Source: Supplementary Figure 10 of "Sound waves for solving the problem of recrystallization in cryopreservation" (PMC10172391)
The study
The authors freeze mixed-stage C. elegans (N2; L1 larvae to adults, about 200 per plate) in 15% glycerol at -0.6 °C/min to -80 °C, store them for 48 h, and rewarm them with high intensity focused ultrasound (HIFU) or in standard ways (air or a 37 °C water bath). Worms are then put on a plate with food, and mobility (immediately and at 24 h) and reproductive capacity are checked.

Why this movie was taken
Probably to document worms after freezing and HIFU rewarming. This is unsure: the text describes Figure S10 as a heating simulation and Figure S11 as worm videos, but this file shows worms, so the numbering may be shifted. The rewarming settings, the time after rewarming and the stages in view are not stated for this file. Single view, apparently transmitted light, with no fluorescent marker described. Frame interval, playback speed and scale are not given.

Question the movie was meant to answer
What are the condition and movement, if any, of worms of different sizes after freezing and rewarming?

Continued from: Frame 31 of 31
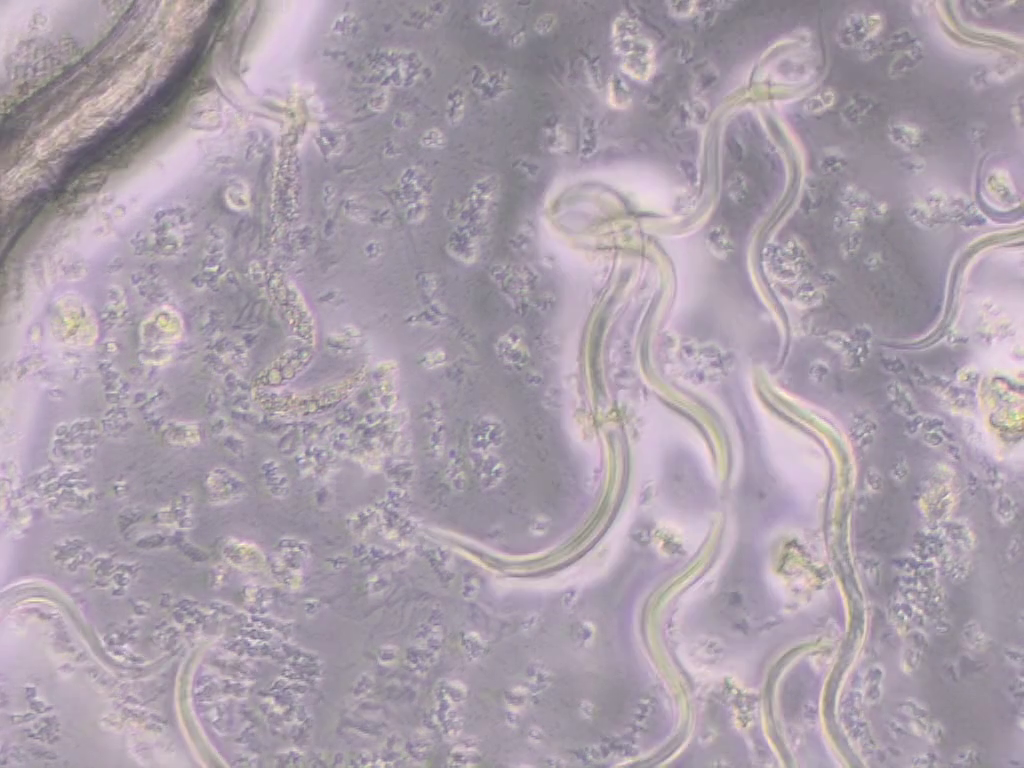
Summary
Each worm moves by alternately contracting dorsal and ventral body-wall muscles against a pressurised body and cuticle; motor neurons and stretch feedback probably pass the bends along it. At frame 1 the bodies look intact, but posture alone does not show life. By frames 5-8, small and intermediate worms slide through their own bends with little slip. By frames 11-13 the thickest animals are crawling too, and the long one draws out a whip-like tail. A slow worm creeps forward by two to three body widths in frames 1-12, then slides backward by about six between frames 12 and 18. From frames 16 to 25, worms turn, cross one another and push through granular material; two juveniles meet head on and pass. Between frames 25 and 30 the collared worm also reverses after meeting other worms; by frame 31 it has paused or stopped. A worm-wide granular column shifts only once, when a worm beside it withdraws (frames 5-7). Times are frame numbers because the interval is unknown; only 24 of the 31 frames are distinct images and the steps between them look uneven, so speeds cannot be compared.

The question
The movie answers partly. Worms from small juveniles to adult-sized animals have intact outlines and coordinated movement: small and intermediate worms by frames 5-8, thick worms by frames 11-16, and turning, crossing and reversal in frames 13-31. Nerve, muscle and body pressure therefore work together in most worms seen. The slow worm travels less, but moves both forward and backward. The granular column may be a carcass, so survival need not be complete. The movie does not show that these worms were frozen or HIFU-rewarmed, when they were filmed, or how they compare with controls; the paper's other movie also shows crawling worms, with no label that makes it a control. Moving worms also enter view selectively, so no survival rate follows, and fertility is untested.

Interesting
First, the slow worm creeps forward, reverses by about the length of its presumed pharynx, then mostly bends its front (frames 1-31). Because its whole body slides both ways along its track, loss of trunk motor function is unlikely; dwelling with a short reversal fits better, with moderate confidence. Longer tracking with unfrozen controls would show whether it is slower than normal.

Second, two reversals follow contact: the slow worm's after the slimmer worm reaches its flank (frames 12-18), and the collared worm's after its front meets another worm and a newcomer crosses its flank (frames 25-30). Yet two juveniles meet head on and both continue (frames 17-20). In unfrozen worms, front-end gentle-touch neurons are thought to evoke reversals, less readily during turns (PMC10617738), so touch is plausible but unproven here. Controlled nose and body touch, mec-4 mutants (gentle body touch), and AVA calcium imaging could test whether mechanosensation survives rewarming.

Third, the inert column has worm-like width and curvature and contains granules and droplets (frames 1-31). It might be a carcass with released lipid or yolk, or bacteria packed into an old track; confidence is low. Higher-magnification imaging for cuticle or pharynx, with DNA and lipid stains, would decide, and comparing plates before and after freezing would show whether freezing produces such remains.

